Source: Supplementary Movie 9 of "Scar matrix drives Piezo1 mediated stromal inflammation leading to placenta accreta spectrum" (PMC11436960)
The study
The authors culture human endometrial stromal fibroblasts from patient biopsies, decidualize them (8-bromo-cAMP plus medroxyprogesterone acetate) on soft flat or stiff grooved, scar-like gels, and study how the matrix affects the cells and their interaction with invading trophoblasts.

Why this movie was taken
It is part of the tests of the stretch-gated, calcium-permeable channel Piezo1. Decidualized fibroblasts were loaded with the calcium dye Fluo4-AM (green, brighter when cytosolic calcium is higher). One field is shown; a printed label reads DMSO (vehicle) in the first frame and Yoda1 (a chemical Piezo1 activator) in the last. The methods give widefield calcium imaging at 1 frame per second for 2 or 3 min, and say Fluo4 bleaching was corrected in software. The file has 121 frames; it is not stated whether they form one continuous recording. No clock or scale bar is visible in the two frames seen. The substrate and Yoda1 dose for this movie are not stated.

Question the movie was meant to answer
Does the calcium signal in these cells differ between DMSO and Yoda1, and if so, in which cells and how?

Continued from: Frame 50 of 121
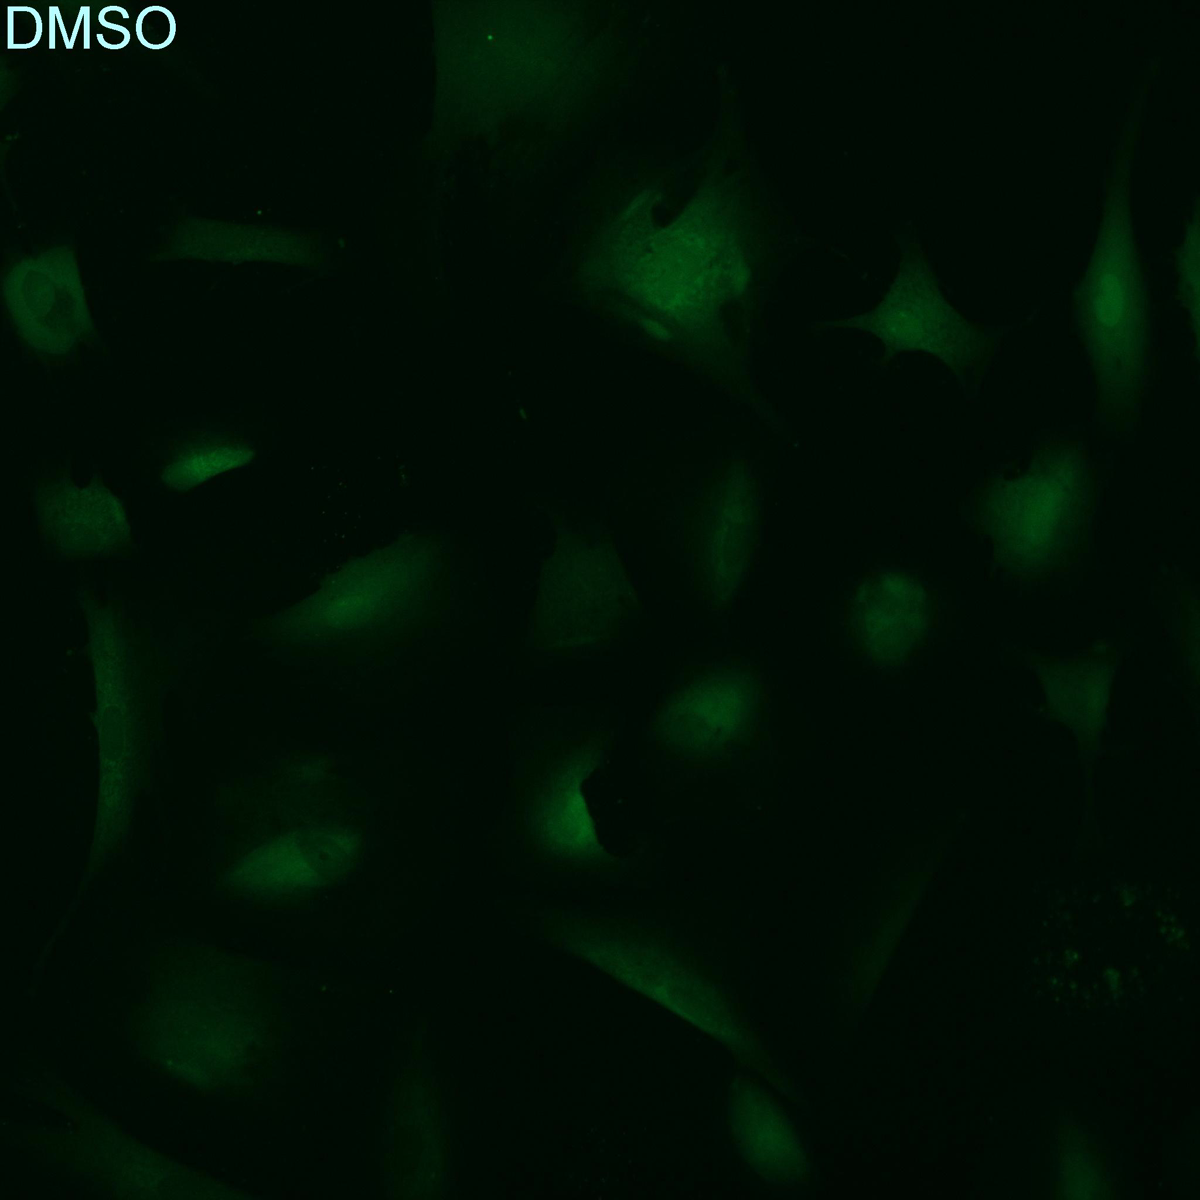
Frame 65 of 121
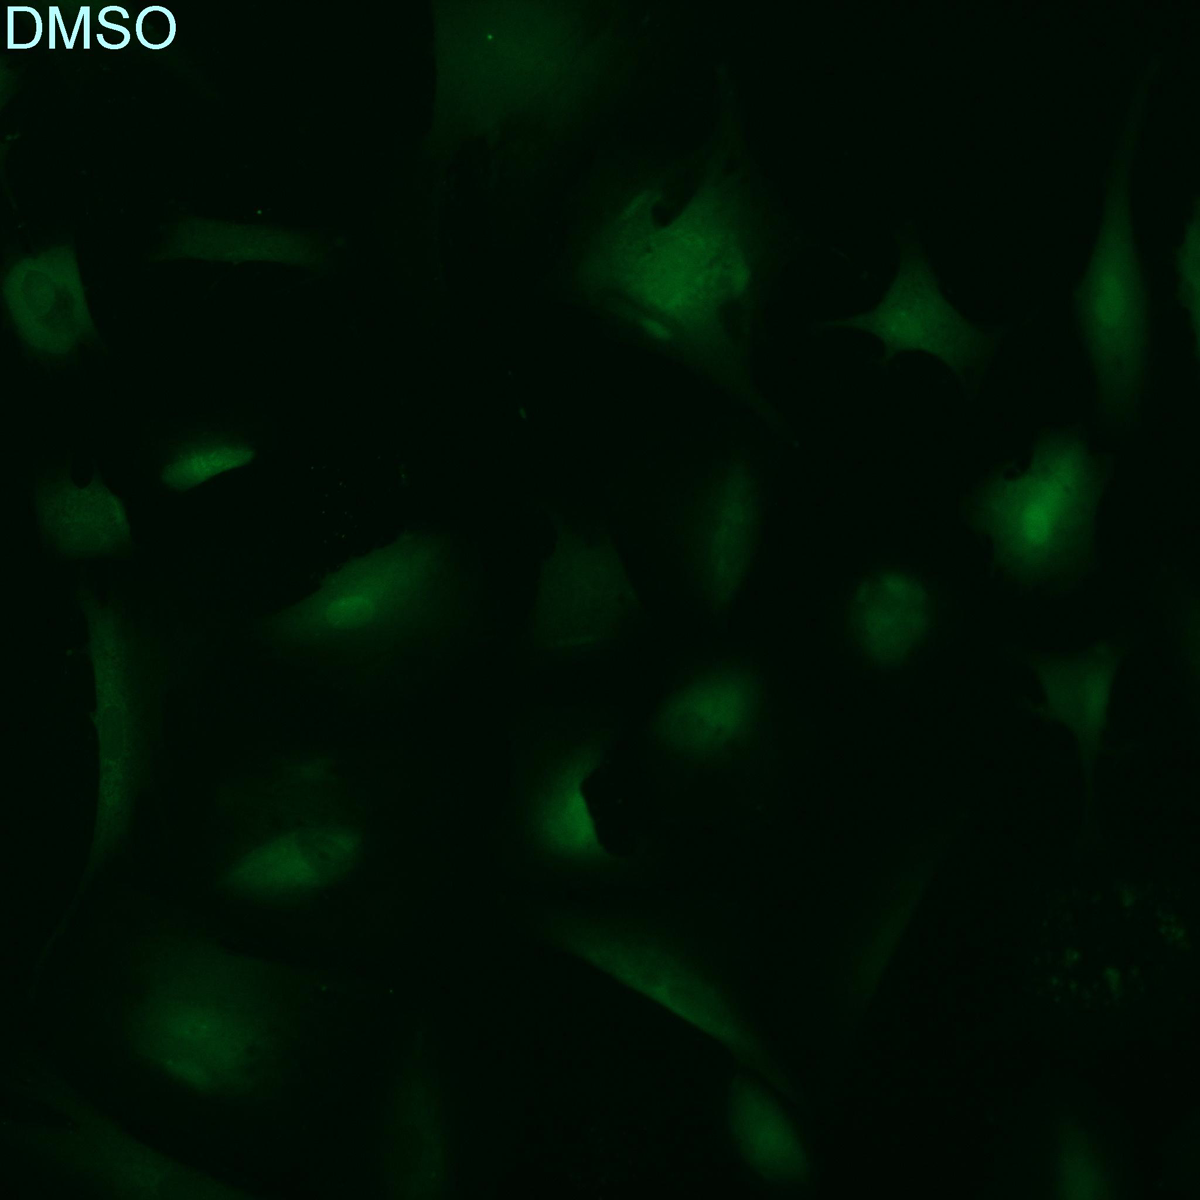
More cells are joining the slow calcium rises under vehicle. The broad cell above the round one climbs across its whole body until about frame 62, to more than twice its resting Fluo4 signal, and levels off, as if entry or store release has come into balance with clearance. The bright oval is probably its nucleus: calcium enters through nuclear pores, and dye there is not excluded by organelles, so it need not exceed cytosolic calcium. The oblique spindle cell gains about another quarter and levels off by about frame 60, also at more than twice its resting signal.

Two further cells start after frame 50. The broad cell low in the field, near the long process-bearing cell, gains about half over its whole body and more around its nucleus, which becomes a distinct bright oval by frame 65. The small triangular cell on the far side rises by nearly a third. The tall spindle cell goes the other way, settling back to its first-frame level and losing its nuclear contrast as its transient ends.

These starts are staggered and far apart, with no wave between them, which fits independent spontaneous activity. Most other cells stay at rest.

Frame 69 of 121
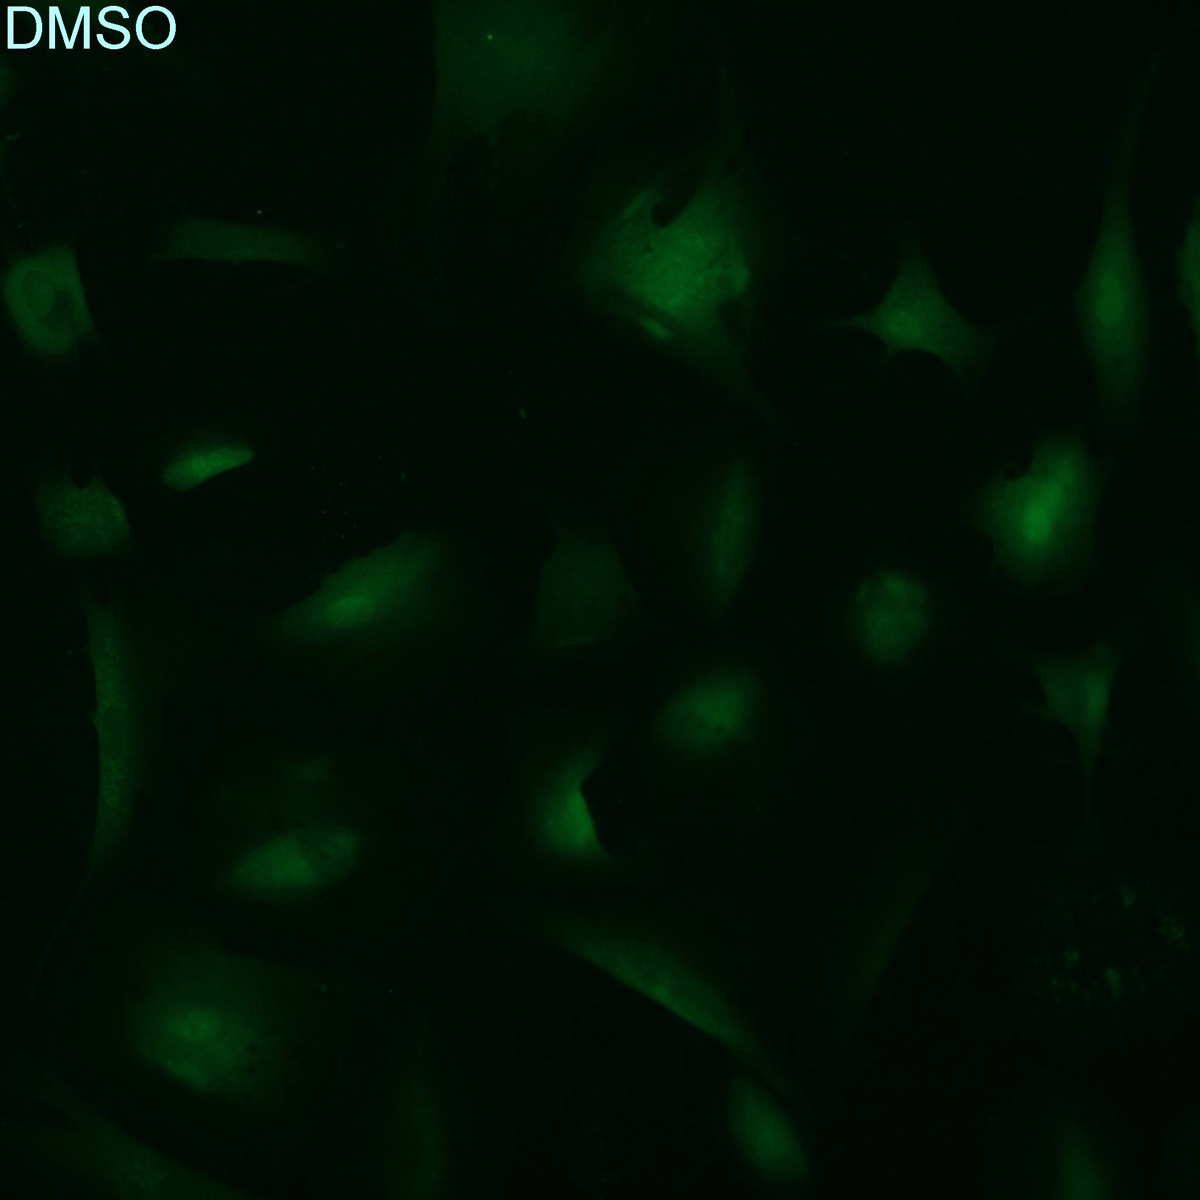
The slow vehicle-phase rises are now at different stages in different cells. The broad cell low in the field, near the long process-bearing cell, is still climbing, adding about a sixth in four frames, with its nucleus increasingly distinct. The small triangular cell on the far side also keeps rising. The first two risers have stopped: the broad cell above the round one and the oblique spindle cell sit at or slightly below their highest levels. Nothing passes between neighbours.

Four cells are thus above their earlier resting signal before any Yoda1 label, two at a plateau and two on the way up. Four frames are too few to tell a lasting new set point from the top of a slow transient, but the tall spindle cell has already shown that such a rise can reverse within tens of frames in this field. Fine edges soften a little in places, which does not account for whole cells gaining while others slip.

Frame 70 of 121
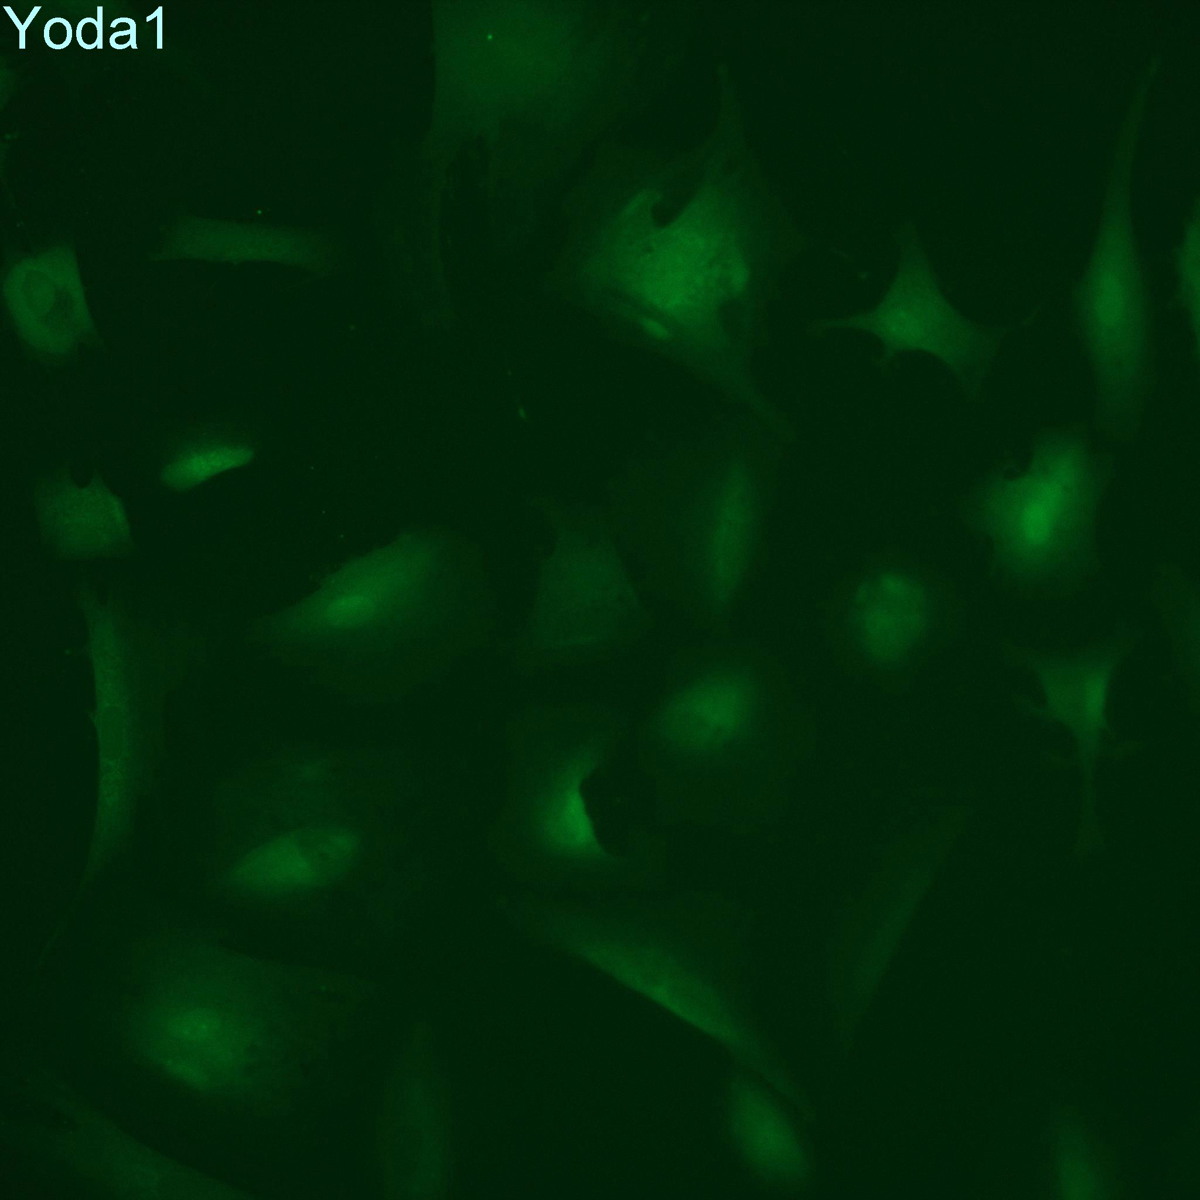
The cells have not visibly responded to Yoda1 in the first frame carrying its label. Once the lighter surroundings are allowed for, most cell bodies and nuclei keep the Fluo4 signal they had one frame earlier, including the four cells already raised under vehicle. The whole field lightens, including cell-free gaps, and its grain increases as expected for real extra light, so fluorescence in or with the added solution is more likely than a display change. Calcium entry would raise Fluo4 inside cells, and unequally.

The punctate cell is gone: its puncta, clear at frame 69, are missing at frame 70, although small specks elsewhere stay sharp. Uniform background light would not hide them, so this remnant or loosely held cell was probably washed off during the solution change, or its trapped dye was lost. That also suggests the two labelled phases are not strictly continuous, although the other cells have not moved, so the gap was probably short.

Frame 70 is a reasonable Yoda1 baseline for the remaining cells, with four of them already raised.

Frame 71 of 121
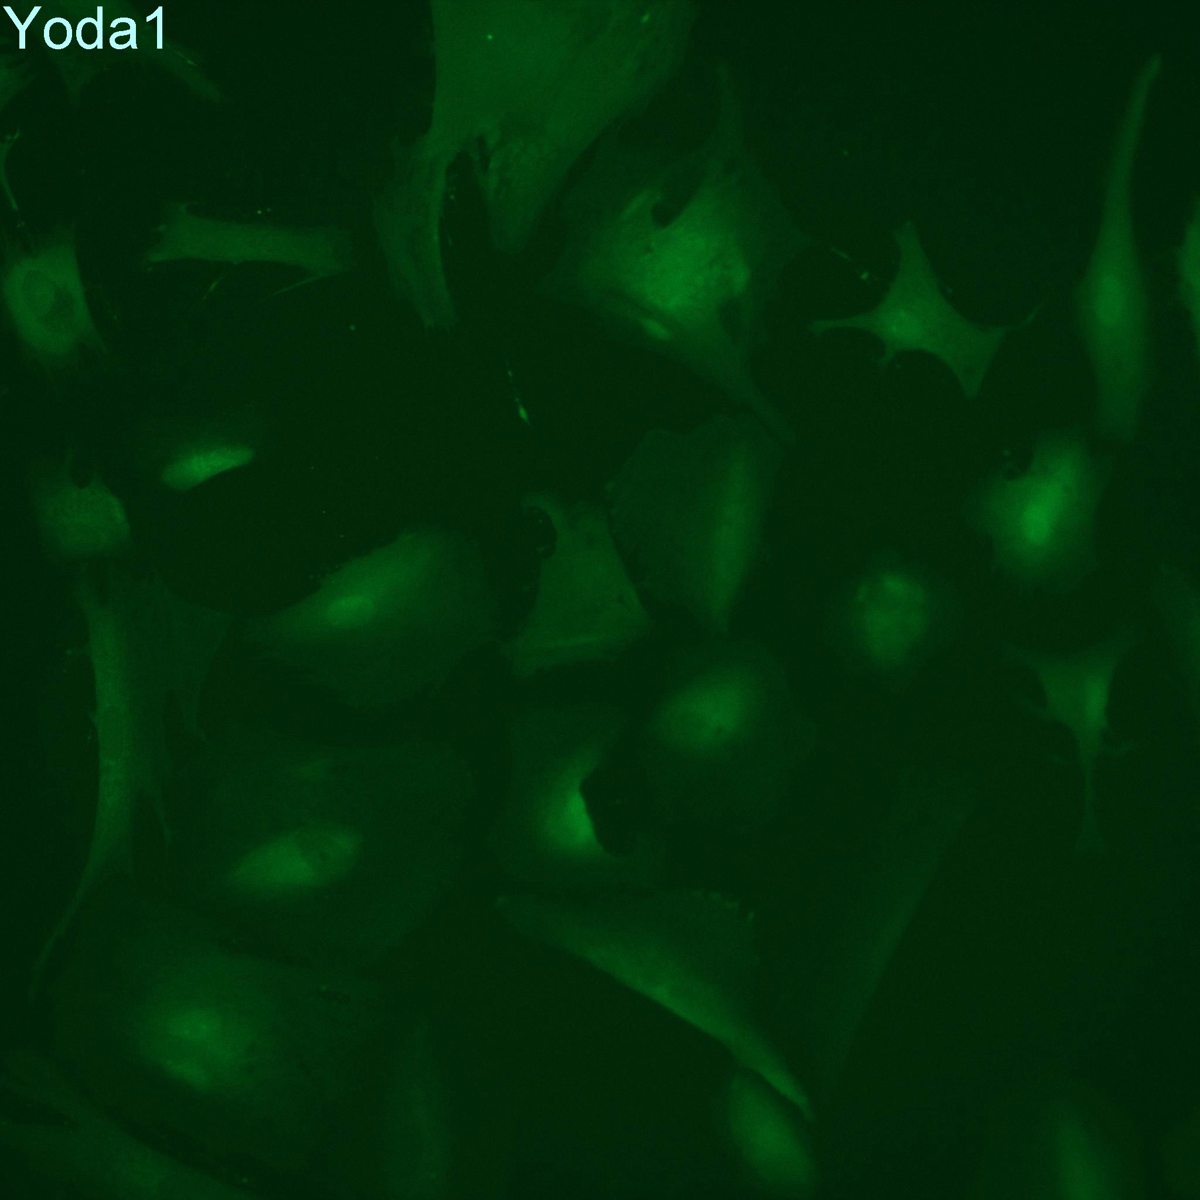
The first cells are beginning to raise calcium under Yoda1, one frame after the label appears. The large cell at the top margin about doubles its Fluo4 signal over the background, and the bar-shaped, central triangular and half-moon cells gain too. The bodies of the broad vehicle-phase riser, the oblique spindle cell and the compact cell stay about level. The gain is most striking in thin lamellae, in fine fibres beside the bar-shaped cell and in a beaded strand, probably retraction fibres or cell remnants. These look sharper because they now hold more signal: inert specks between the cells are as crisp in one frame as in the other, so a focus change explains little of it. The margins were already faintly there, so they have not been extended in a second.

Thin processes have much membrane for their volume, so channels opening across the surface should raise calcium there before it builds up in the thick cell body. Rapid Piezo1-mediated entry would look like this, although shear from added solution could open the same channel. The background also lightens slightly more, but the gain differs from cell to cell.

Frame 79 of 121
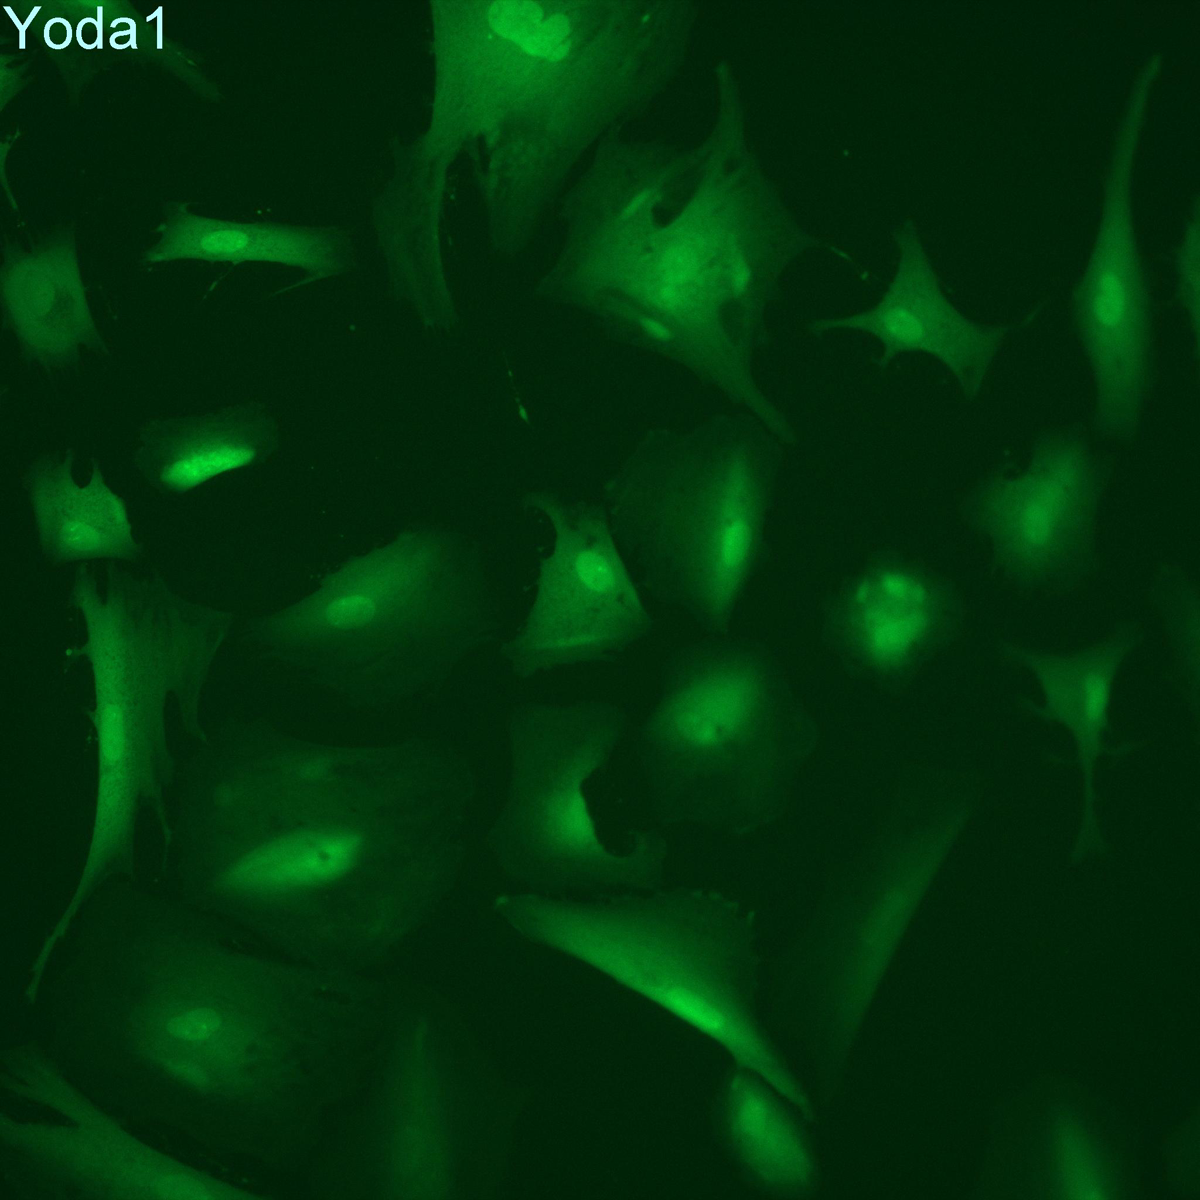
The cells are now responding to Yoda1 across the field: all of some two dozen measurable cells gain Fluo4 signal within about eight frames, far more widely than the few slow risers under vehicle. The large top-margin, bar-shaped, central triangular and half-moon cells lead, rising steadily from frame 71 and passing half of their final gain by 72-73. The tall spindle and oblique spindle cells follow by 74, and the long process-bearing cell by 75. The compact, round and large stellate cells reach half by about 78. Background light falls slightly meanwhile, so this is a rise inside cells.

Early and late responders are scattered through the field with no front crossing it, so each cell probably reaches its response on its own rather than receiving a wave or an advancing edge of drug. Piezo1 entry is the likely cause, perhaps amplified through stores, though flow during addition could contribute. Nuclei stand out as calcium probably diffuses through their pores. The cell with a dark bite in its edge, next to the oval cell, gains more slowly, by about 60%. The broad vehicle-phase riser alone stays nearly level, as if little further entry or dye range were available to it.

